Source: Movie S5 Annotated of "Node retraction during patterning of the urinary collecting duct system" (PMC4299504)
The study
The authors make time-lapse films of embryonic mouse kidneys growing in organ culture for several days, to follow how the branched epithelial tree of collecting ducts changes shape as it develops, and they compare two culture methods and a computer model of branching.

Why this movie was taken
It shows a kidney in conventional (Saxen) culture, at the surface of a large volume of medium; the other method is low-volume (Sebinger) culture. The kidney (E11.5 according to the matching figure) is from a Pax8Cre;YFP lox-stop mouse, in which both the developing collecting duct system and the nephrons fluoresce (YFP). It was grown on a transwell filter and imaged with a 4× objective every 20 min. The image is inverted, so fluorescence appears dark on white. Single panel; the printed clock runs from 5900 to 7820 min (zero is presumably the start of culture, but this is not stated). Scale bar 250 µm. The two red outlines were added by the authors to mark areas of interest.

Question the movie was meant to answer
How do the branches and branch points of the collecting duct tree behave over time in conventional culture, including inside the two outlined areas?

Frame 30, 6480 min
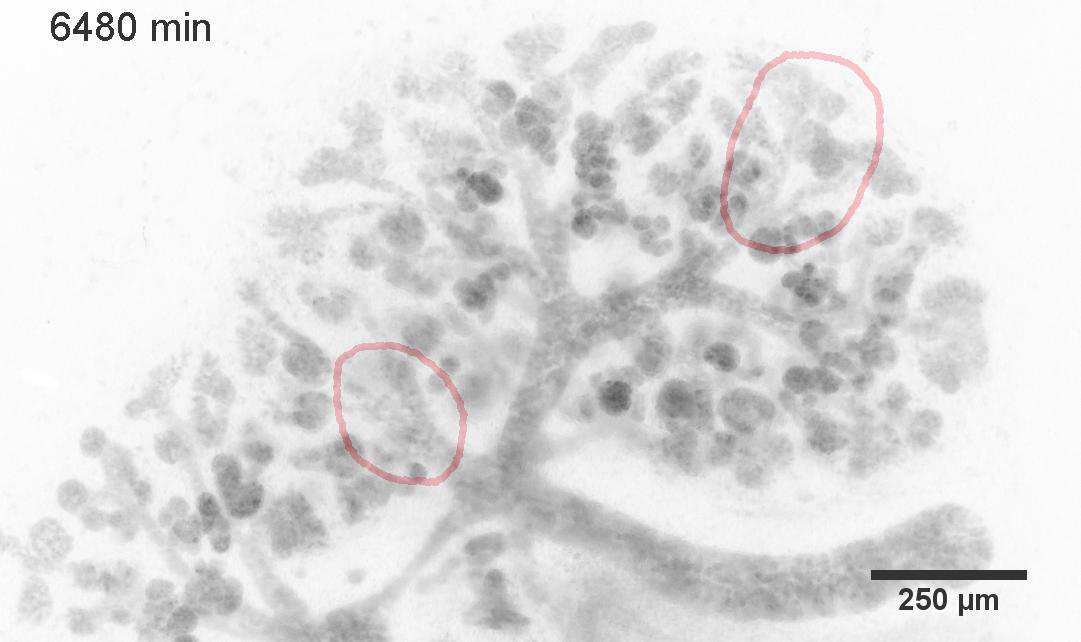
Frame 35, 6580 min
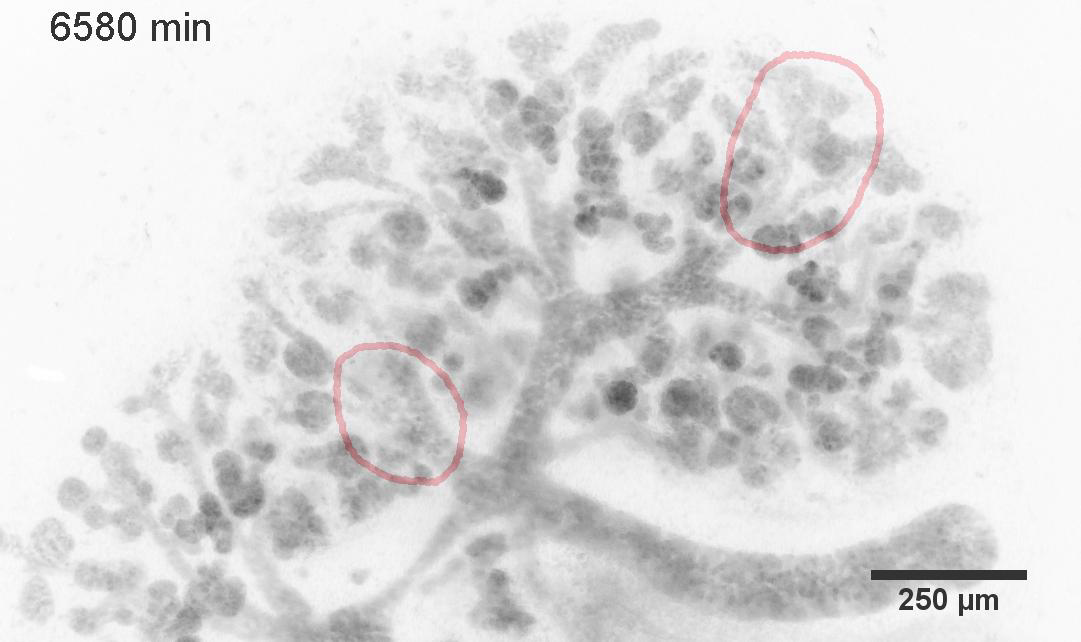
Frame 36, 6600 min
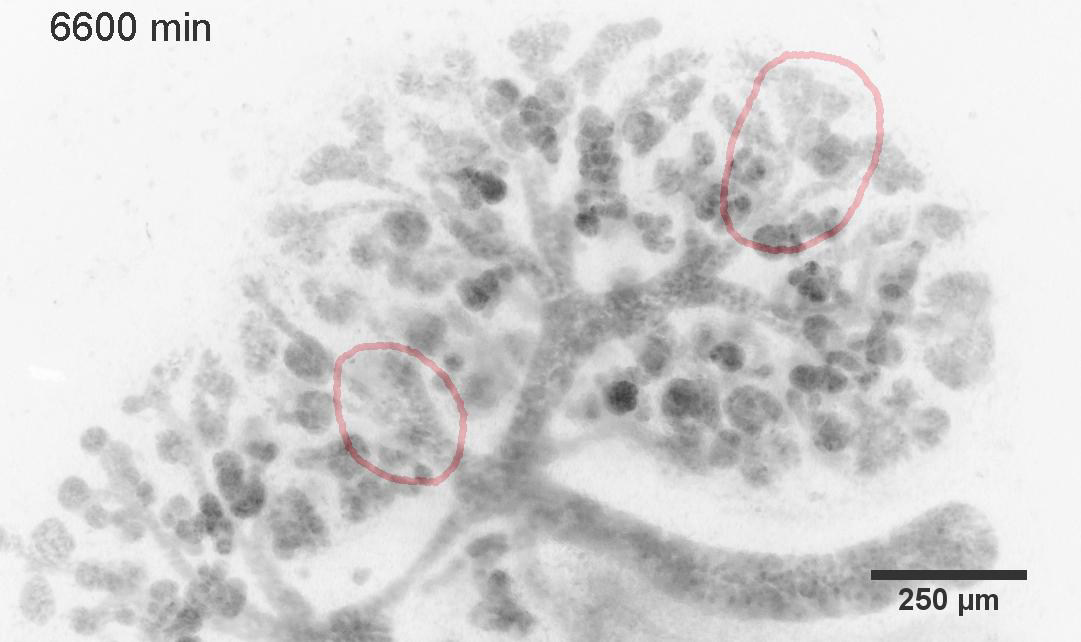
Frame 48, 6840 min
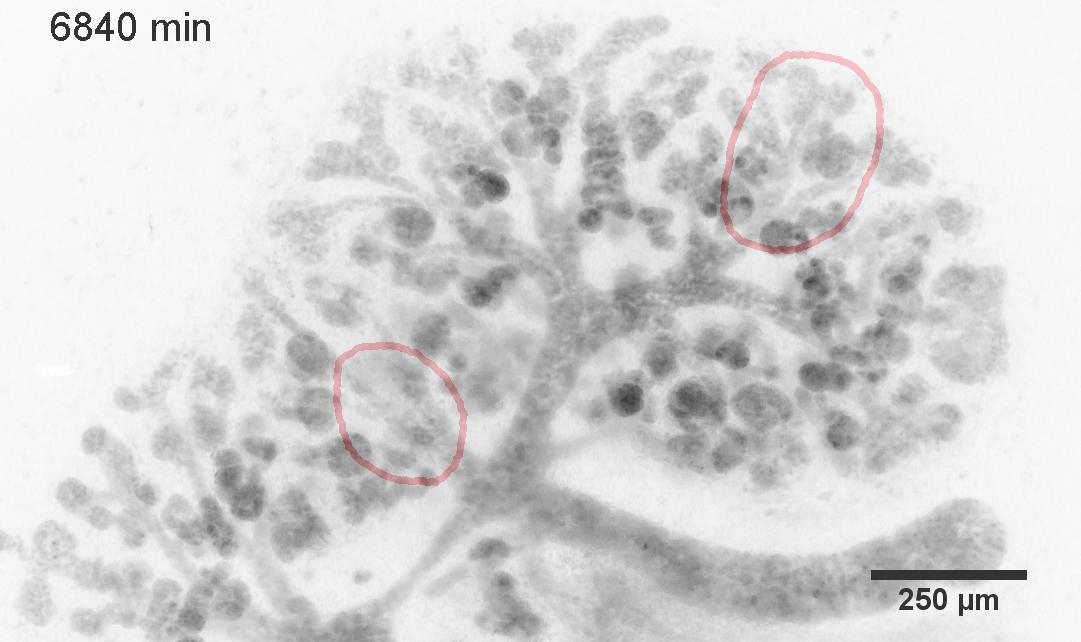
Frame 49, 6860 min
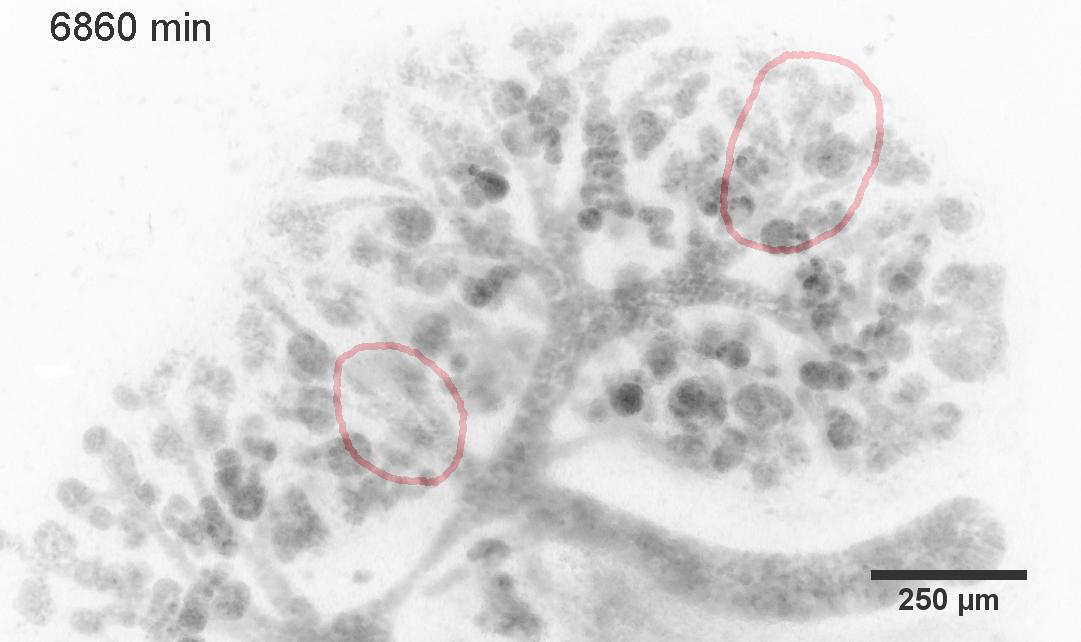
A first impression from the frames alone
The crotch of a peripheral fork deepens, and several pale ducts then fan from nearly one base. Frames: the pale crotch between two daughters moves about 20 µm toward the base between 6480 and 7000 min (my notes' estimate). By the last frames several thin pale ducts run side by side from the base of the outline. Inference: a second node shifts inward in a different region and branch generation, and successive shifts may pack separate forks into an apparent multi-way origin. The nephron beside the base moves outward at the same time, so passive spreading alone does not obviously carry the crotch inward.

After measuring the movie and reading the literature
Outer kidney fork slides slightly inward, already reported
In one cultured mouse kidney, the notch of one fork near the outer edge creeps roughly 10 micrometres inward while the wider tissue drifts outward, which the authors already name as an example of their "node retraction"; whether several ducts finally share one base cannot be seen in this flat image.

What could not be tested comes first. The movie is a flat wide-field projection of one kidney. Internode length in 3D, the number of daughters per node, and the base of the fan cannot be checked, so a multi-way node is not shown.

Collecting ducts begin as a bushy tree and end as long, nearly parallel tubes. The source paper proposes that forks slide backwards, turning a Y into a V. The reader saw this in the outer ring.

The fork is real: in Movie S5 one stalk carries two sprays of tips from about 5060 min, and a second arm leaves lower down. Between 6480 and 7000 min its upper notch moves inward in 18 of 18 edge measurements, by 1.3-9.3 µm, and in 12 of 12 patch tracks, by 4.4-11.4 µm; by 7120 min the patches reach 11-19 µm. The reader's 20 µm by 7000 min matches only a reading by eye. Before that, the notch moved outward, so over the whole film it ends near its starting height.

The lower fork stays within 5 µm in 9 of 9 tracks, so the stalk shortens in projection by about 7 µm, then about 14 µm, of roughly 100 µm (inference). The wider tissue goes the other way: 70 of 70 patches farther than 80 px move outward. Close to the notch the picture is mixed, with 12 of 23 patches inward, and a daughter duct on the left also moves inward. The inward motion is thus a local zone, not the notch alone. Organ-wide spreading does not explain it; tilt in depth, overlapping arms, or local tissue flow might. Focus change is unlikely.

The fan is weaker. Three dark bands cross the ring at the start and four at the end, most traceable from early frames. A second notch deepens by about 20 µm. Nephrons hide the bases.

The paper already reports the central event. Its Results name this ring as an example of a young outer node retracting, and a supplement marks the node at start and end. Figures 1-3 and 5 show the same behaviour elsewhere, and convergence by neighbouring retractions is stated and modelled. The second Saxen-Sebinger comparison I could see by eye is one other kidney.

What remains is small: the timing of one node's reversal and its comparison with surrounding tissue. Cause is untested. I found no other paper reporting this movement in five searches.

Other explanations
1. Optical un-masking of overlapping arms, or tilt of the stalk in depth (about 0.2). For: 2D wide field, threshold-dependent tip, shortening could be foreshortening. Against: the dark web under the notch also moves, as a band and as patches. Not excluded.
2. Local tissue flow that carries duct and neighbours together. For: 12 of 23 patches near the notch move inward. Against: the lower fork hardly moves, so the stalk still shortens in projection. Overlaps with retraction and cannot be cleanly separated.
3. Organ-wide passive spreading (below 0.05 alone). Against: distant tissue goes outward, 70 of 70. It fits the earlier outward phase.
4. Pressure from the enlarging right glomerulus: plausible cause, untested.
5. Focus change (about 0.05): ring sharpness follows the whole frame.
6. Fan as a true multi-way node from stacked retractions: not testable, base hidden.
7. Fan ducts only coming into focus late: disfavoured for most bands; one thin band at x about 778 is not traced to its origin.

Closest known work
Nearest: PMC4299504 (source, opened): same fork, ring and claim. Left as new: only the time course of this node (outward, then inward), its comparison with 135 tissue patches, and the second deepening crotch.
PMC4448276 (passages opened): divergence angles and self-avoidance of collecting duct branches; no node movement in the passages read.
PMC3219680 (passages opened): Cer1 alters trifurcations, pelvis size and distance to first branch points; no moving node in the passages read.
PMC6115188 (passages opened): tips with attached nephrons still bifurcate in explants; no retraction in the passages found.
PMC10112963 and PMC10300433 (search openings only): cell motion in mammary bifurcation, different organ and process.
Djonov 2002, vascular intussusception: the analogue named by the source; not opened.

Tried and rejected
- Flood-fill of the pale gap: leaked to the box edge at most thresholds.
- Notch measure after frame 68: jumps when nephron pieces cross it.
- Lower-fork kymograph as an internode length: meets the base nephron and a pale channel; replaced by patch tracking.
- Mapping Movie S5 onto the main movie: about 15 px off at the ring, so used for ancestry only.
- Movie S2 as positive control: viewed, not measured.
- The 45 px shift tracked round the left ring was not validated and is not used.
- My first draft said most neighbours move outward; patch tracking shows this holds beyond 50 px but not close to the notch.

